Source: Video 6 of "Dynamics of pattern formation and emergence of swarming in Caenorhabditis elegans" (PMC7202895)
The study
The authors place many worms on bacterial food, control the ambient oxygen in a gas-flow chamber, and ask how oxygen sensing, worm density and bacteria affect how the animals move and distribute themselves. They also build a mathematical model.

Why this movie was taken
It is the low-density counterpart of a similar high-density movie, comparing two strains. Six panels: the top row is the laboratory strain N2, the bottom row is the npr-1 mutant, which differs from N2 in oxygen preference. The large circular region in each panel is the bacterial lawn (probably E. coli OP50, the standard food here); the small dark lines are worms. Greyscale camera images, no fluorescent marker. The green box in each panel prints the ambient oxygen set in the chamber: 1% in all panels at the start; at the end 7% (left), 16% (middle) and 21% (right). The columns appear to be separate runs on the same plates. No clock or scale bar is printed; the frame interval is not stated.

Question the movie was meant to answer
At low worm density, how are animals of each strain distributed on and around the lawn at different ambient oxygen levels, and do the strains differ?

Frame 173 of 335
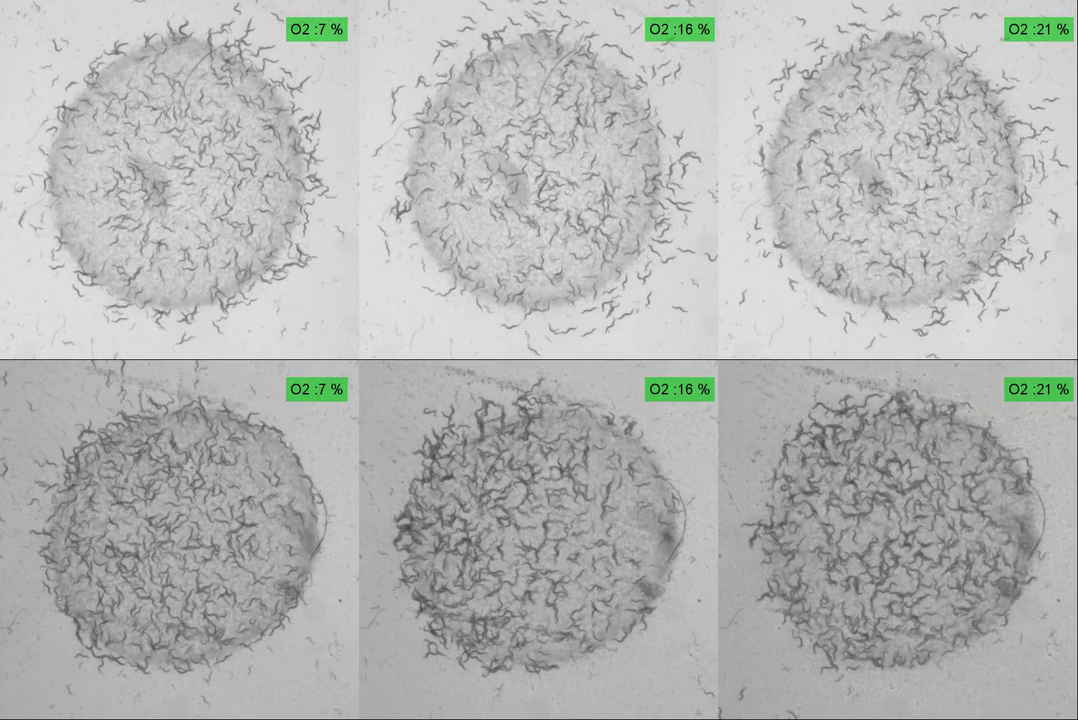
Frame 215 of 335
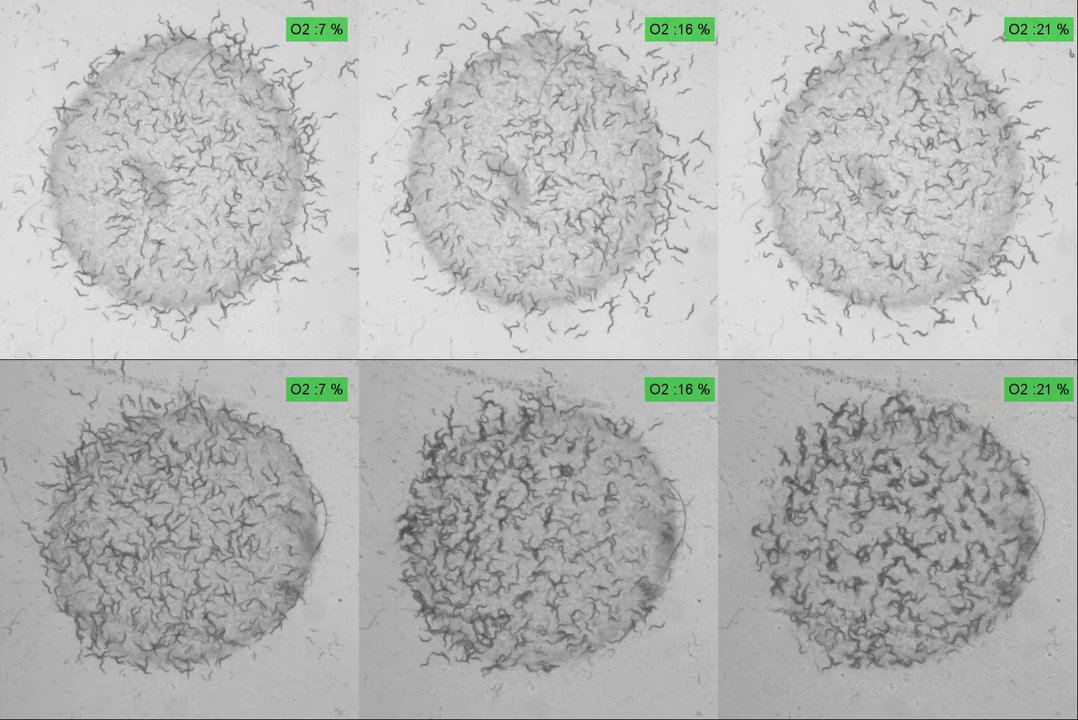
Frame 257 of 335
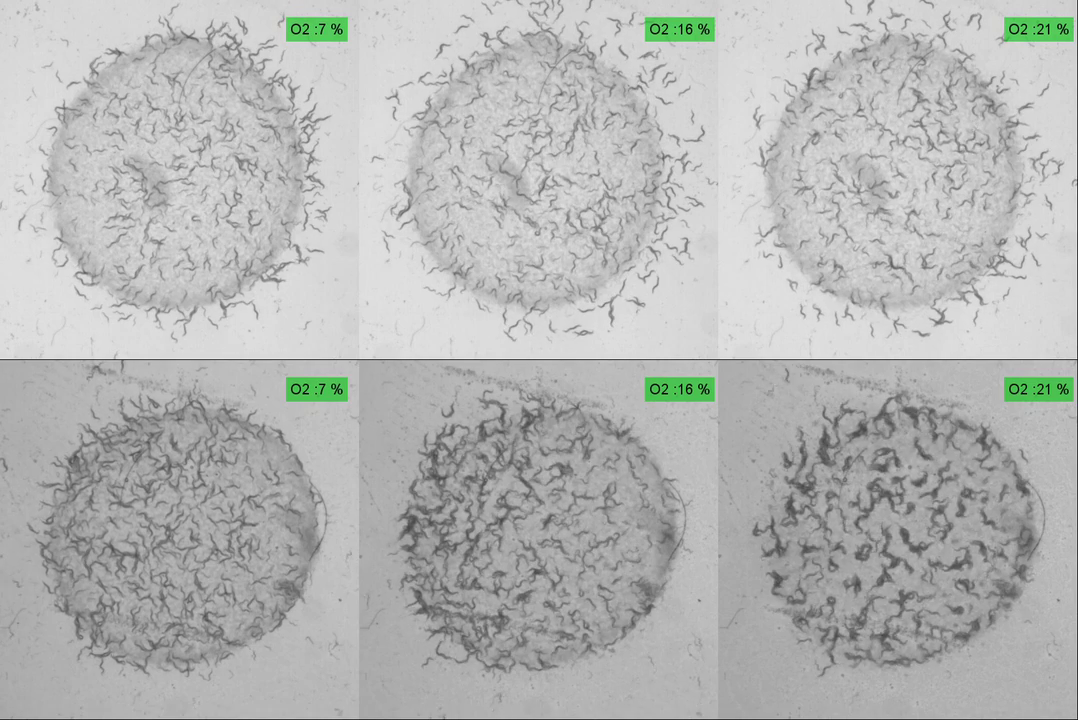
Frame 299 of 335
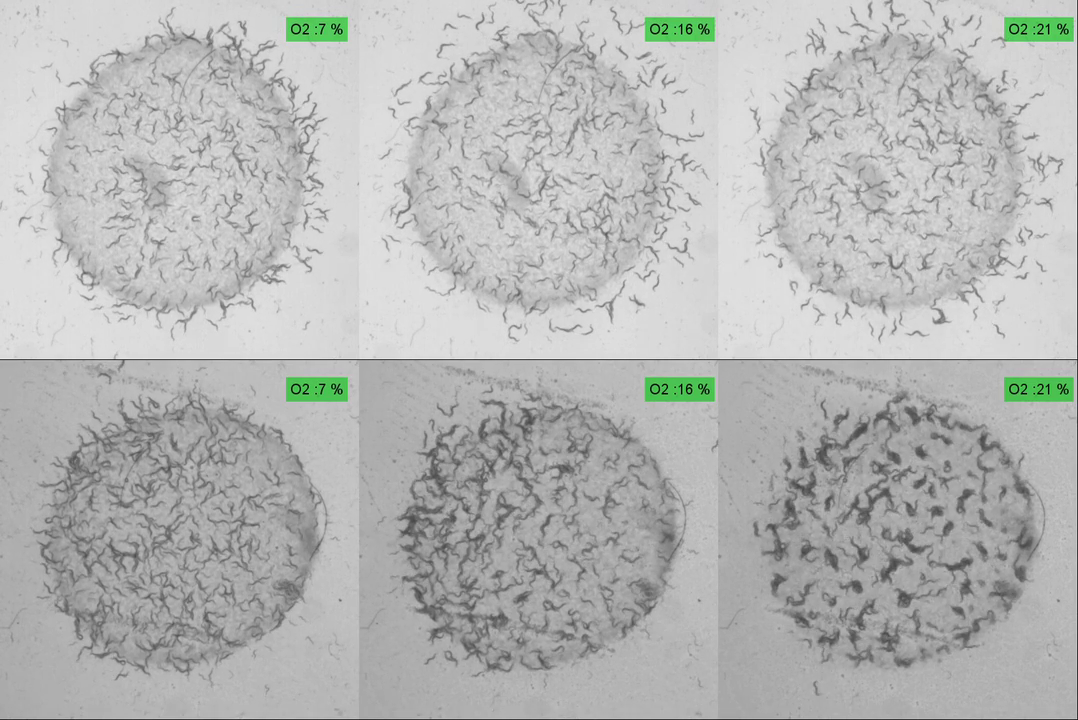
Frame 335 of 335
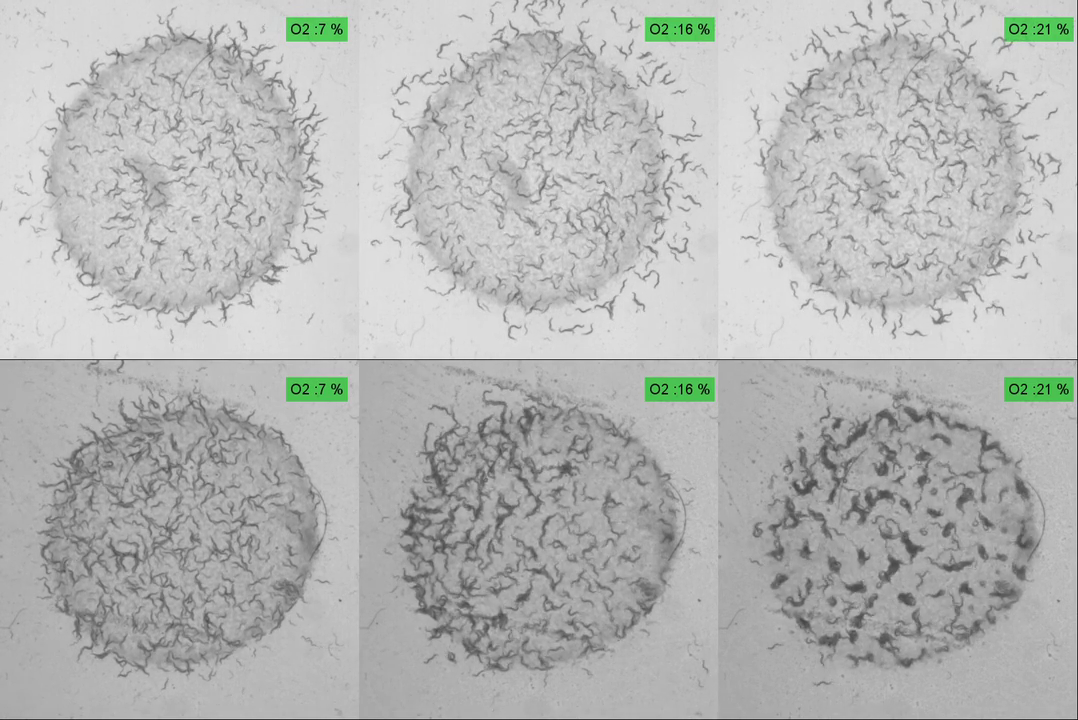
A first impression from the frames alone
Sparse npr-1 worms build a pattern of many small, spaced clumps rather than one aggregate or a border ring. Frames show a mesh of worms coarsening into bundles by about frame 173-215, then into compact clumps with clear food between them by about 257. The spacing holds to 335, with some short chains. npr-1 worms classically gather at the border (established knowledge), yet here clumps form over the whole lawn. Inference: the pattern has its own spacing, as expected from local feedback in which worms deplete oxygen and then slow or turn where it is lower, with replenishment from the air limiting the range. Contact-driven clumping that has run out of nearby worms could look the same. Coarsening may also only be slow.

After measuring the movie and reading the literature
Sparse npr-1 worms form scattered clumps on food
When oxygen rises from 1% to 21%, a sparse population of npr-1 worms gathers into dozens of small clumps all over its food patch; the source paper already shows and models this, in a figure that appears to use this same plate, and the clumps are not clearly spaced more regularly than chance.

Two tests came out against the stronger claim, or could not be run. The spacing is not clearly more regular than chance, and oxygen was not measured around these clumps.

What is seen: in the one sparse npr-1 lawn taken from 1% to 21% oxygen, worms condense into many small clumps across the lawn. The mesh at frame 173 thickens into bundles by 215, and separate clumps are clear by about 295-335, later than first reported. A spectral peak at 29.7-31.5 px appears by frame 215 and doubles in power by 333. The same measurement finds no such peak in the 7% npr-1 lawn and a weak, wandering one at 16%; low-density N2 shows no growing peak at 21%. Worm cover near the rim (0.29) lies within the interior range (0.19-0.33), so there is no border ring on average. Duplicated frames and brightness drift are excluded.

What is not shown is a spacing set by the pattern itself. I placed the same clumps at random without overlap and compared spectra with no preselected band. Excess order reached p<0.05 in 1 of 6 runs on 21% frames (p 0.04 at frame 301; 0.12-0.23 otherwise). Nearest-neighbour regularity equalled the random case. In the denser, longer Video 9, spacing grew from about 45-50 px to 76-89 px before the clusters broke up. The paper's stability condition limits only short wavelengths and its simulation coarsens. A model of starved larvae found that an attractant alone gives neither fixed size nor spacing (PMC8354456). The steady peak over about 120 frames here may be an early stage.

The cause is inferred. Dependence on oxygen and strain fits oxygen feedback, but neighbour-driven clumping (PMC6522220) is not excluded and may act with it.

The source paper already contains the result. It states that npr-1 forms small aggregation patterns even at low density, citing this video. Fig. 2f, left, shows the dots, Fig. 2d simulates them, and the bottom row of Fig. 3d appears to be this plate, sharing its debris streak and lawn edge. Supplements to Fig. 3 show the oxygen series and the simulated oxygen dip in a cluster. Oxygen consumption with replenishment from air is the paper's own model.

All that is left as new is a spacing measurement, from one lawn, that mostly fails its control. Replicates and longer filming at low density would settle it.

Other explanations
1. Contact or neighbour-driven clumping limited by local supply of worms (edge reversal, slowing in company, short-range taxis; PMC6522220). For: spacing is only 1.5-2 worm lengths; Clark-Evans 1.45-1.53 equals random non-overlapping placement of the same clumps, 1.44-1.49; band-free spectral test p = 0.131, 0.232, 0.232, 0.121 (frame 335, four settings), 0.04 (frame 301), 0.182 (frame 277). Against as a full account: high O2 is needed at least as a permissive signal. The best z is always near 28-31 px, so weak order is not excluded. About 40% as a contributor; not exclusive of oxygen feedback. 
2. Slow coarsening caught early. For: Video 9 and the paper. Against: the peak does not move over about 120 frames of Video 6. About 75% that longer filming would show larger spacing. 
3. Artefact (lighting, duplicates, cadence): about 2%. 
4. Lawn defects fixing the sites: about 5%; clumps also form away from visible defects.

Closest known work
PMC7202895 (source, opened): same plate as far as can be told, same dots, same oxygen-feedback explanation. Left as new: only a spacing measurement for the dots, which came out mostly no different from random placement. 
PMC6522220 (Ding et al. 2019, opened, passages): npr-1 clusters on food from edge reversals, speed switching and taxis to neighbours; multiple clusters may coexist; no ambient O2 scan in the passages read. 
PMC8354456 (L1 aggregation model, opened, passages): starved larvae form fairly uniformly spaced aggregates; an attractant-only model has no fixed size or spacing and coarsens, so a longer-range repellent is needed. Same question of spacing, different stage and cue; by analogy it speaks against fixed spacing from a single oxygen field (inference). 
PMC3937155 (abstract only): npr-1 variation decides dispersal versus edge aggregation.

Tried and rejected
First-moment spectral length was dominated by single-worm texture. A check returned figures but no numbers; rerun as a check. An apparent pass, power in the 28-38 mHz-style band (0.028-0.038 per px) above all 60 random placements at frames 301 and 335 (18.3 vs 17.3; 17.4 vs 16.4), used a band chosen after seeing the peak; at frame 257 it did not pass (12.7 vs null 11.8, sd 2.1), and the band-free test mostly fails, so I withdrew it as evidence. Clark-Evans above 1 looked like order but the null gives the same. Low-frequency suppression not found at 21% (26-43% of nulls as low at 257-335); at 173 low-frequency power was higher than 98% of nulls. At 16% low-frequency power is below all nulls, unexplained (possibly background subtraction or the uneven left-right density). Video 9 spectra before clumping are not reliable wavelengths. The 28.8-31.5 px peak in Video 5 matches Video 6 in pixels, but the pixel scales may differ, so it is not counted as a repeat.

